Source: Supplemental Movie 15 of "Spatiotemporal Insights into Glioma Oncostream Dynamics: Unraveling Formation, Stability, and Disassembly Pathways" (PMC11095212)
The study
The authors grow mouse glioma cells on laminin-coated glass-bottom dishes as an in vitro model of oncostreams (bundles of aligned, spindle-like tumour cells). They film the cells by confocal time-lapse, track them, and test how cell density, matrix, neurotransmitters, calcium and cytoskeletal drugs affect their organisation and movement.

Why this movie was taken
It is the treated half of a pair testing Rho GTPase signalling; Movie 14 is the untreated control. The cells are NPA glioma cells (NRAS-G12V, p53 and ATRX knockdown) from a genetically engineered mouse tumour, given Rho-Activator I (Cytoskeleton, CN01) at 2 µg/ml. Green is GFP expressed by the tumour cells themselves; it marks the cells and is not an activity sensor. Single panel, 20X objective, one image every 5 min, about 16 h in total. Field 425 × 425 µm (0.415 µm per pixel at 1024 × 1024). No clock or scale bar is visible in the frames supplied. The exact time of drug addition relative to the first frame is not stated.

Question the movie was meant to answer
Does Rho-Activator I affect the organisation and movement of the glioma cells, and if so how and when?

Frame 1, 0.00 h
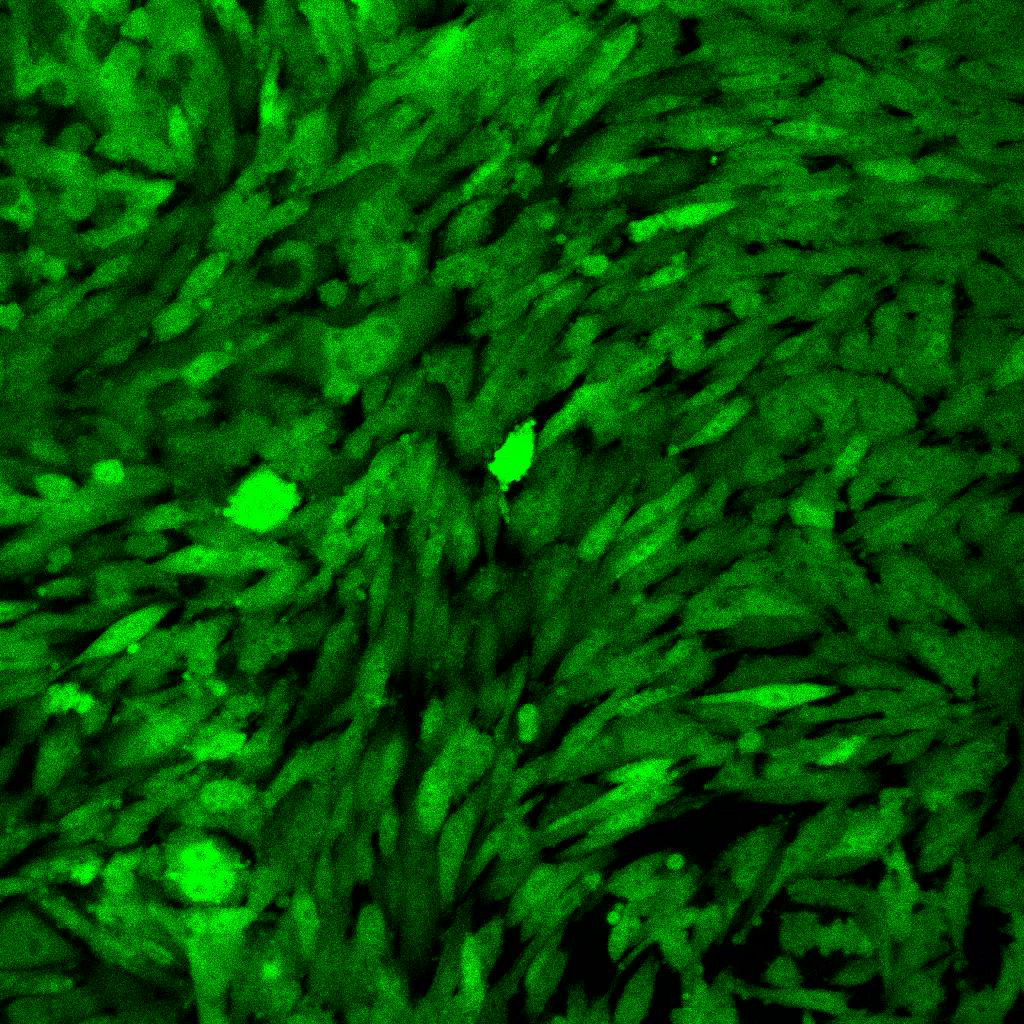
These glioma cells form a crowded sheet whose order comes from their own shape and pushing. Each cell crawls by protruding at one end, gripping laminin through integrins and pulling its rear forward with actomyosin. In other dense cultures of spindle-shaped cells, contact and steric packing make neighbours line up, as they do in oncostreams. RhoA, through ROCK and formins, sets contractility, stress fibres and rear retraction. CN01 is reported to activate Rho indirectly, by inhibiting the phosphatase SHP-2; it is calpeptin-based, so calpain inhibition could also slow adhesion turnover. The experiment asks whether extra Rho activity jams, rounds up or reorders this moving sheet, or leaves it flowing.

At this point the sheet is nearly confluent and already locally aligned. Spindle cells share an oblique axis through the centre, turn gradually toward a flatter course along one flank, and run more steeply below the centre, while broader, less ordered cells occupy one corner. Open substrate remains near the opposite corner, where cells have room to spread. A few rounded, ragged-edged, very GFP-bright cells could be dividing, dying or loosely attached. There is no general rounding or contraction, but one frame cannot show movement, and drug exposure may already have begun.

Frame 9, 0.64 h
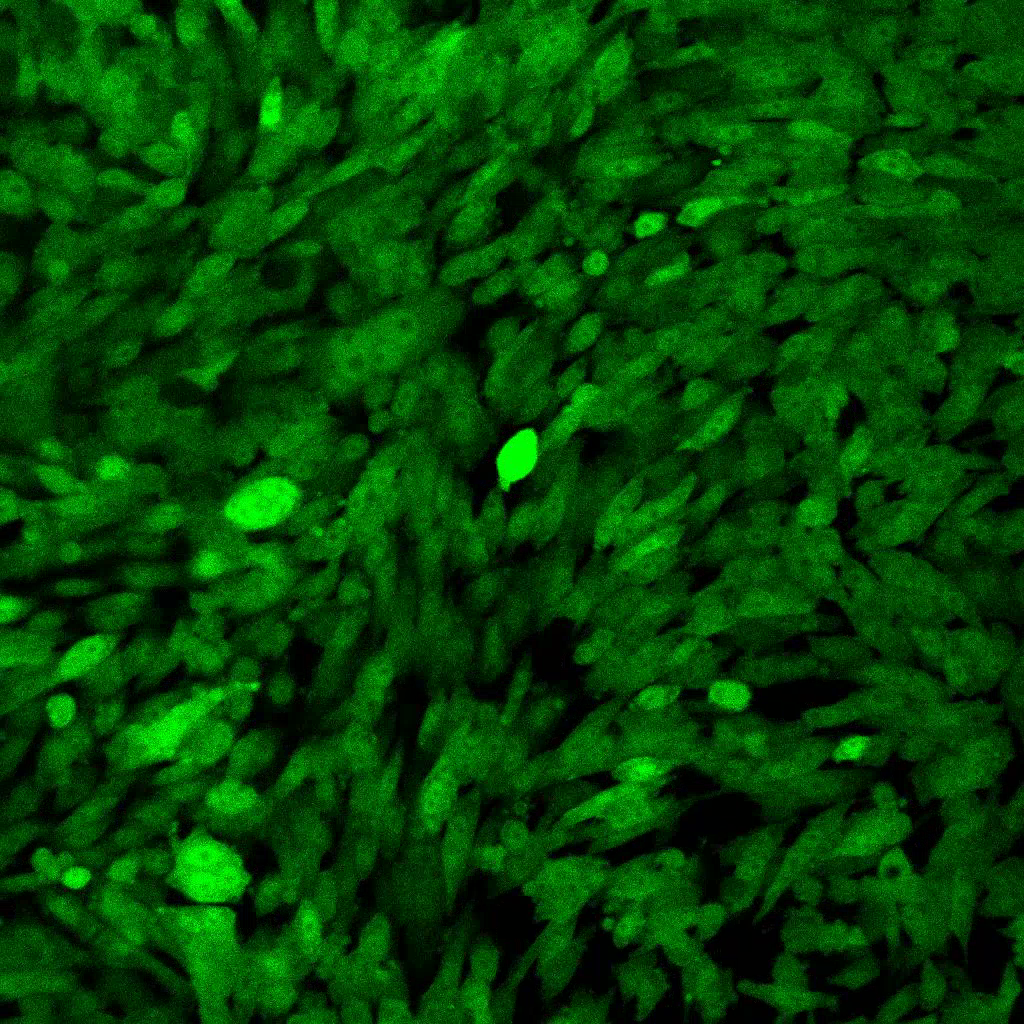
The sheet contracts in one quick step and then nearly holds, keeping its overall alignment, as expected if actomyosin tension briefly outpaces spreading and adhesion. Bare substrate grows from about 9 to 13% of the field within the first 5 min and then stays there to 0.64 h, while many spindles become shorter and plumper. The clearest case is the bright spindle near the open-substrate corner: it shortens sharply in that first 5 min and is a compact, rounded cell by 0.64 h. RhoA–ROCK activity could do this by pulling in tails and weakening neighbour contacts. The untreated dish (Movie 14) shows no such step, so ordinary settling is less likely, but the two dishes may not have been handled alike.

The response is uneven: one cell in the left flank shows a tapered process by 0.56 h, so polarity is not lost everywhere. The bright left and central cells stay in place and their ragged margins smooth, as if small protrusions were drawn in. The large bright cell at lower left instead keeps a spiky margin and short processes; several dark nucleolus-like spots in it fit an interphase cell, perhaps with more than one nucleus.

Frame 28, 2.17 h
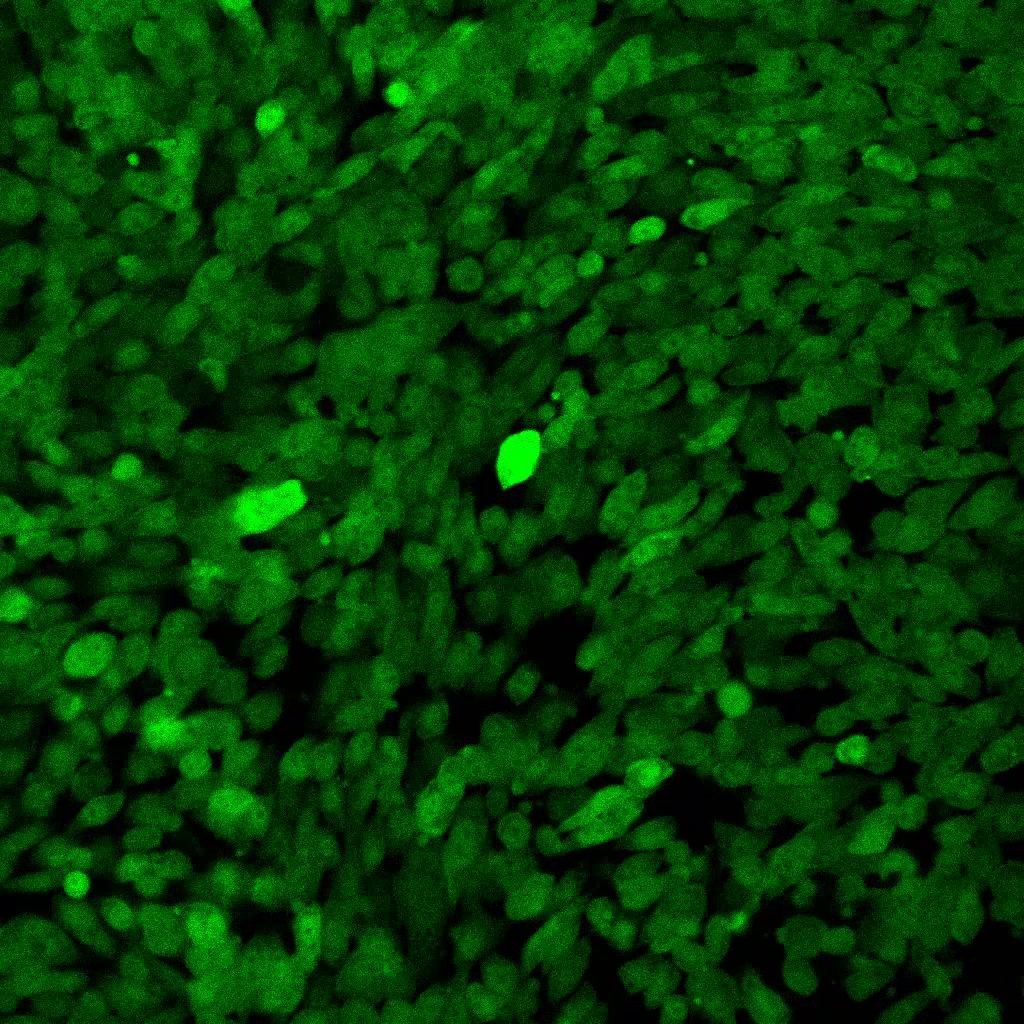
The contraction has spread from scattered cells to much of the sheet, and the cells are rounding in place rather than travelling. Across the lower half, spindles have become short ovals or discs, opening gaps between neighbours. Regional alignment there falls by about half, because cells without a long axis can no longer steer one another; the oblique bundles across the upper right, which began more crowded, lose only about a third and remain recognisable, though shorter. The tapered cell in the left flank holds its process until 1.13 h, then has pulled it in by 1.45 h, leaving a bright speck near the former tip, probably a torn-off adhesive remnant. That suggests tension beating adhesion, consistent with Rho–ROCK activity but not proof of it; a shift to a higher focal plane could exaggerate the roundness.

The large spiky cell at lower left goes further: its body bulges by about 1 h, shrinks into rounded lobes by 1.3 to 1.45 h, and then fades within about 10 min, either lifting out of focus or dying. The bright left cell does the opposite of most and lengthens slightly, while the bright central cell barely moves.

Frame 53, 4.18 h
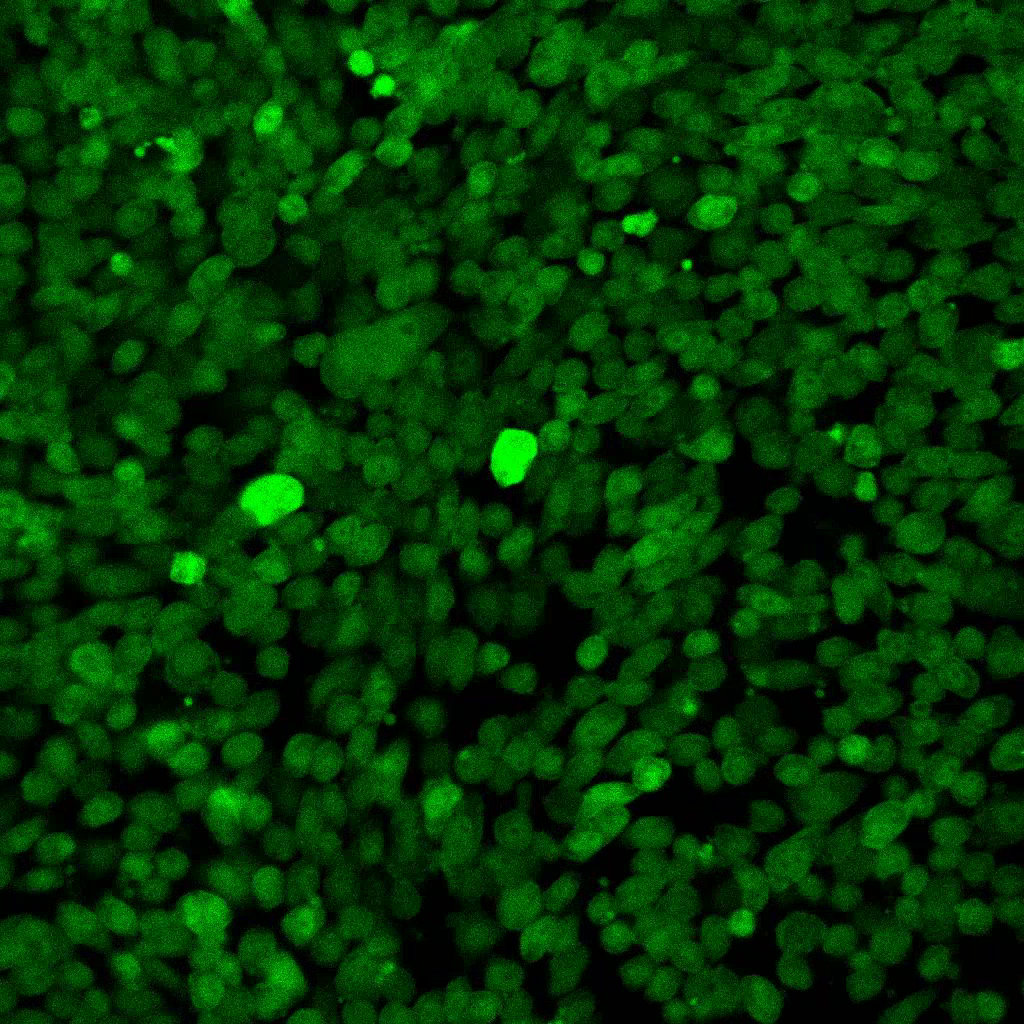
The rounding has now overtaken the oblique bundles that had resisted it, so the sheet is losing its oncostream-like order almost everywhere. Across the upper right, tapered spindles shorten progressively into ovals and discs while staying near their original neighbours; only a few elongated cells right of centre still share an axis. Gaps widen between them, as expected if cortical tension pulls in protrusions faster than adhesions can hold them. In a model of glioma cells, stretching round cells into ellipsoids increases stream formation (PMC7244185); here the reverse change accompanies its loss. Even the two brightest cells become rounder in place, and the large flat cell above centre smooths its ragged margin.

Some cells also bleb. Below the left bright cell, small blebs cluster by 2.81 h and become a compact, knobbly body by 3.54 h. In the upper right, a smooth bright oval rounds and shrinks by about a quarter, then puts out a bud and is two-lobed by 4.18 h, keeping its GFP. Caspase-cut ROCK1 drives blebbing in apoptosis (PMC11139034), but high Rho–ROCK tension can cause blebs in living cells, so these shapes do not settle whether the cells are dying.

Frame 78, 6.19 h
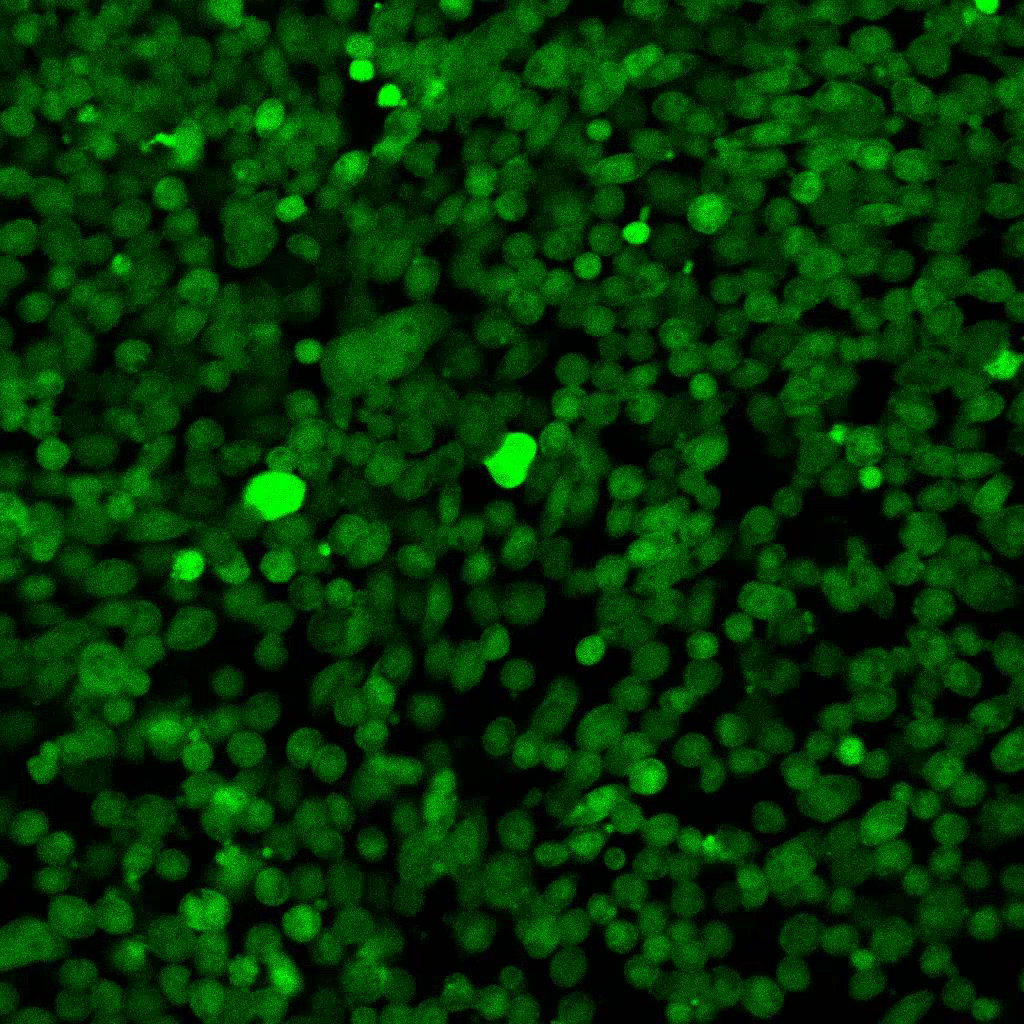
The sheet is moving from rounding toward loss of cohesion. Right of centre, most of the last aligned cells shorten into a cluster of ovals, but a small bundle beside the bright central cell stays elongated, as do scattered cells in the upper right and the large flat cell above centre, perhaps because broader adhesion resists cortical tension better. Gaps widen steadily rather than in a burst, and GFP-covered area falls from about 75 to 69% of the field, while the number of recognisable cells does not drop and cells typically shift only about 2 µm, as in a touching pair at lower left that hardly moves. Contraction in place, rather than migration or mass detachment, therefore opens most of the gaps. Most discs keep even GFP; since cytosolic GFP leaks from ruptured cells, their membranes are probably intact.

Some cells are nevertheless lost. In the lower left, one cell brightens into an oval by 5.15 h, breaks up within 5 min, then leaves fragments, fitting apoptosis, although lifting through focus could contribute. In the lower right, a bright fragment cluster appears by about 4.5 h, and a bright disc beside it vanishes between 4.5 and 4.75 h. The knobbly body below the left bright cell, by contrast, smooths into a small bright disc, so its blebbing need not have meant disintegration. Sustained Rho–ROCK tension and toxicity remain hard to separate.

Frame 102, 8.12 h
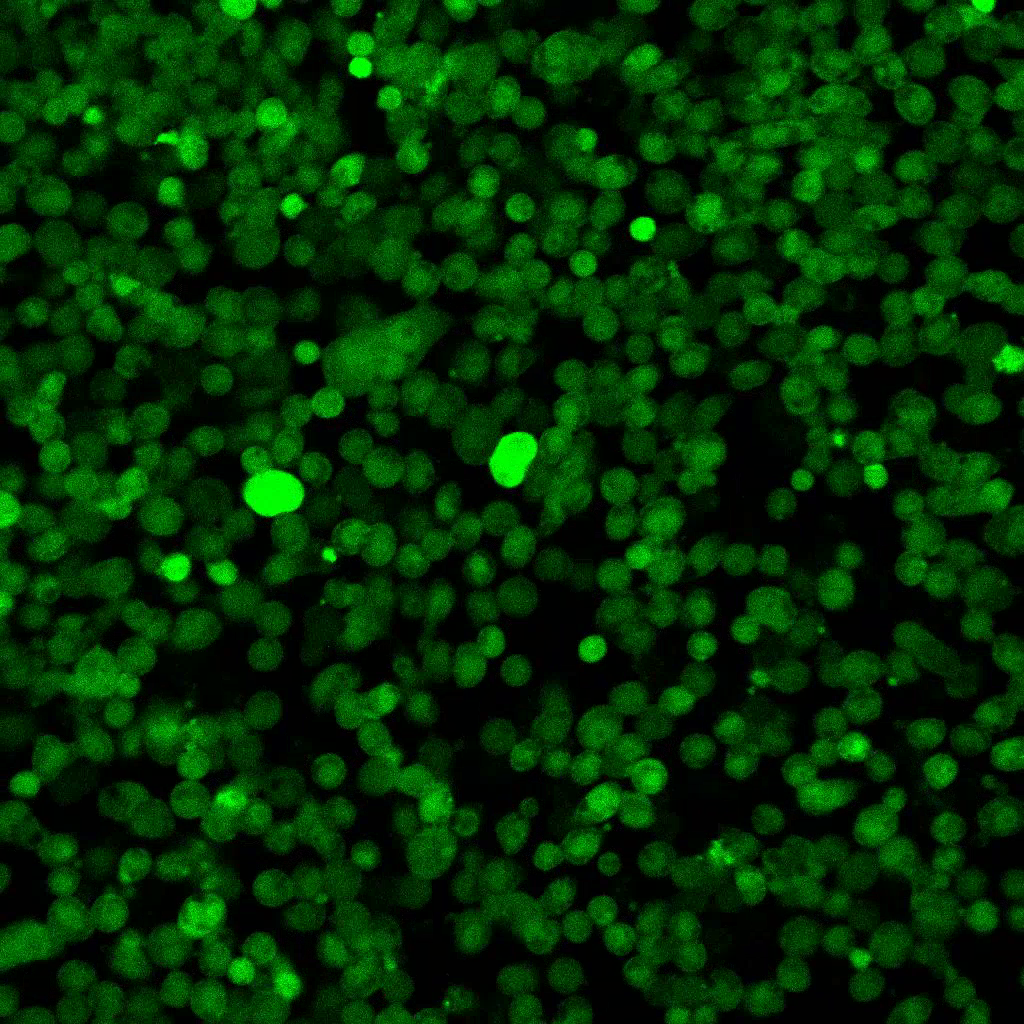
The sheet is nearing the end of shape change, and its main change is still gap widening as cells draw in, with only a few cells lost. GFP-covered area falls from about 69 to 60% of the field, the fastest fall of the past six hours, while the number of recognisable cells hardly changes. Most cells are already discs, so little polarity remains to lose. The bright cell above and right of centre, which had budded and turned lobed, pulls in its last thin process and becomes a smooth disc with its GFP retained, showing that lobing here need not end in break-up. The two brightest cells change little: the left one is already rounded, while the central one remains a clear oval. None of the rounded cells I can follow clearly re-spreads or crawls into the gaps, as expected if contractility stays high or adhesion has failed. The large flat cell above centre and a small bundle beside the bright central cell still resist.

In the lower left, one disc keeps its size but fades between about 6.5 and 7.2 h, leaving bare space. It may have floated out of focus or ruptured and leaked GFP, so intact membranes cannot be assumed everywhere. Beside the small bright disc below the left bright cell, a dimmer cell condenses into a small, brighter lump, and the fragment cluster in the lower right persists, probably a dead cell. Continuing death makes toxicity or anoikis (death after detachment) harder to dismiss.

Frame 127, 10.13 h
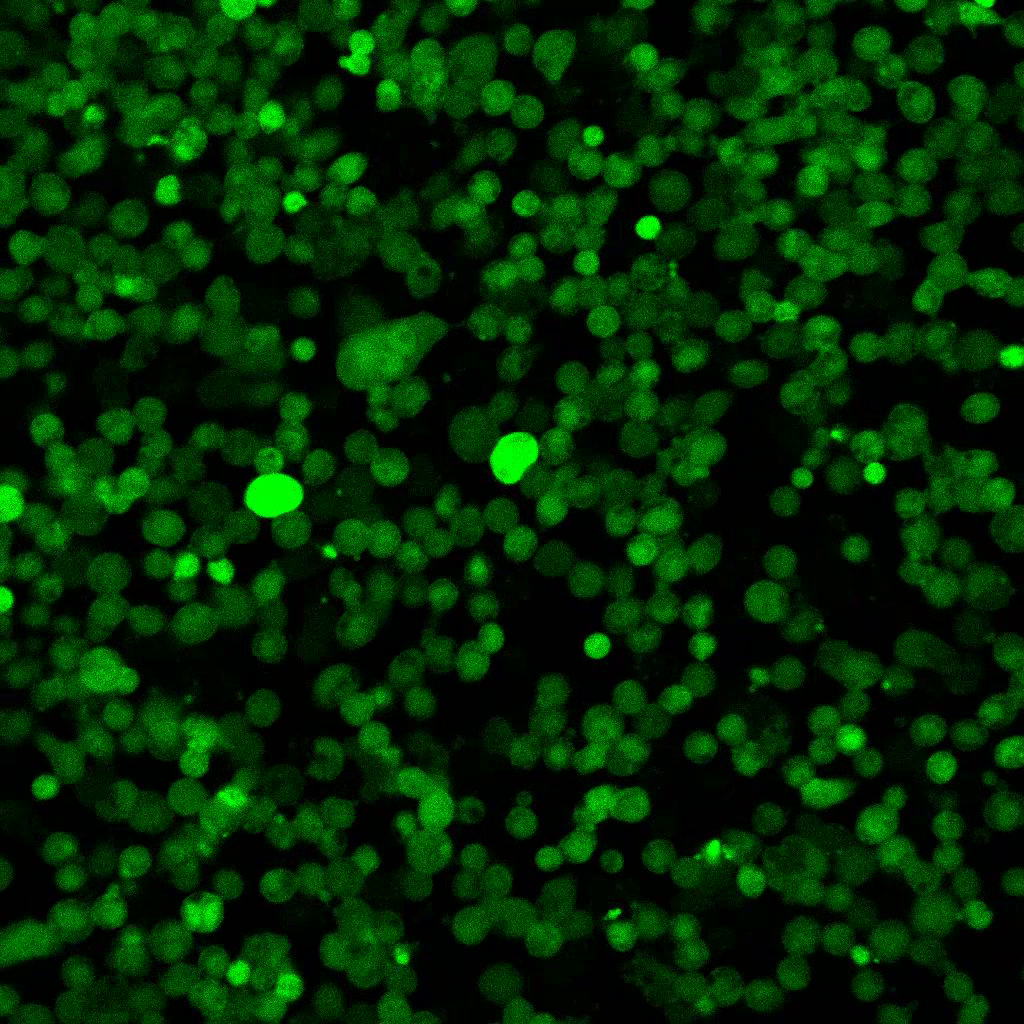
Even the best-anchored cells are now giving way, while the sheet keeps losing individual cells. The large flat cell above centre draws in its broad margin on the side away from the centre and becomes a compact teardrop, its nucleus and a dark nucleolus-like spot clearer. One narrow end remains extended, perhaps still held by adhesion. The bright central cell rounds slowly but is still a distinct oval, about 1.3 times as long as wide.

A disc just below the flat cell keeps its size and GFP until 9.57 h, loses about half its GFP at unchanged size and position by 9.65 h, and is nearly black at 9.73 h. Fading in place with a sharp outline fits a membrane that suddenly ruptures and leaks its cytosol, better than a cell floating away. Near the top edge, one of two touching bright discs becomes a lobed cluster only after 9.81 h, probably late apoptotic blebbing. Most other discs stay near their neighbours, typically shifting 1 to 2 µm in these two hours without clearly re-spreading, so movement remains largely arrested. Yet sudden membrane failure in single cells means that failing viability, as well as sustained Rho–ROCK tension, could explain the arrest.

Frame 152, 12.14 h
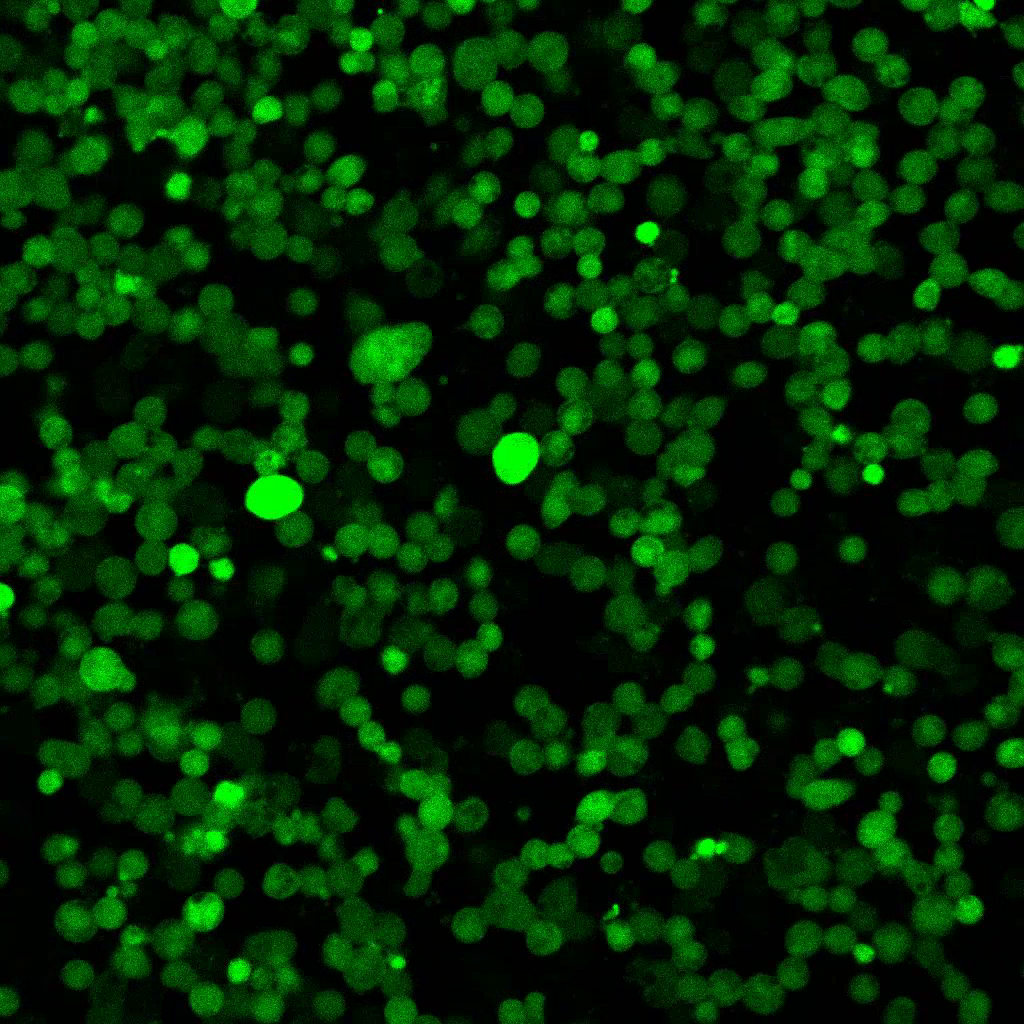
The last strongly polarised cells now lose their remaining extensions, so the sheet has almost no front-rear shape left to organise movement. The large flat cell above centre pulls in its narrow end and becomes a compact oval; a thin thread joins that end toward a neighbour during the pull, probably a retraction fibre or residual contact, as expected if its last attachments are yielding to cortical tension. A teardrop cell near the top edge also becomes a disc, and the bright central cell rounds further, to about 1.2 times as long as wide.

Below centre, discs remain lined up like beads, probably because rounding in place preserves their neighbours' positions even though they can no longer steer. Loss continues: a bright disc below the central cell shrinks and turns ragged from about 10.4 h, throwing off blebs as its GFP drains, and only a faint trace remains by 10.8 h, which fits disintegration with membrane rupture. In the lower left, a knobbly bright cluster forms from about 11.1 h, probably apoptotic. Other cells linger as faint outlines that keep their footprint, probably dead cells emptied of GFP rather than cells that left. Arrest persists, but ongoing death still prevents attributing it to Rho alone.

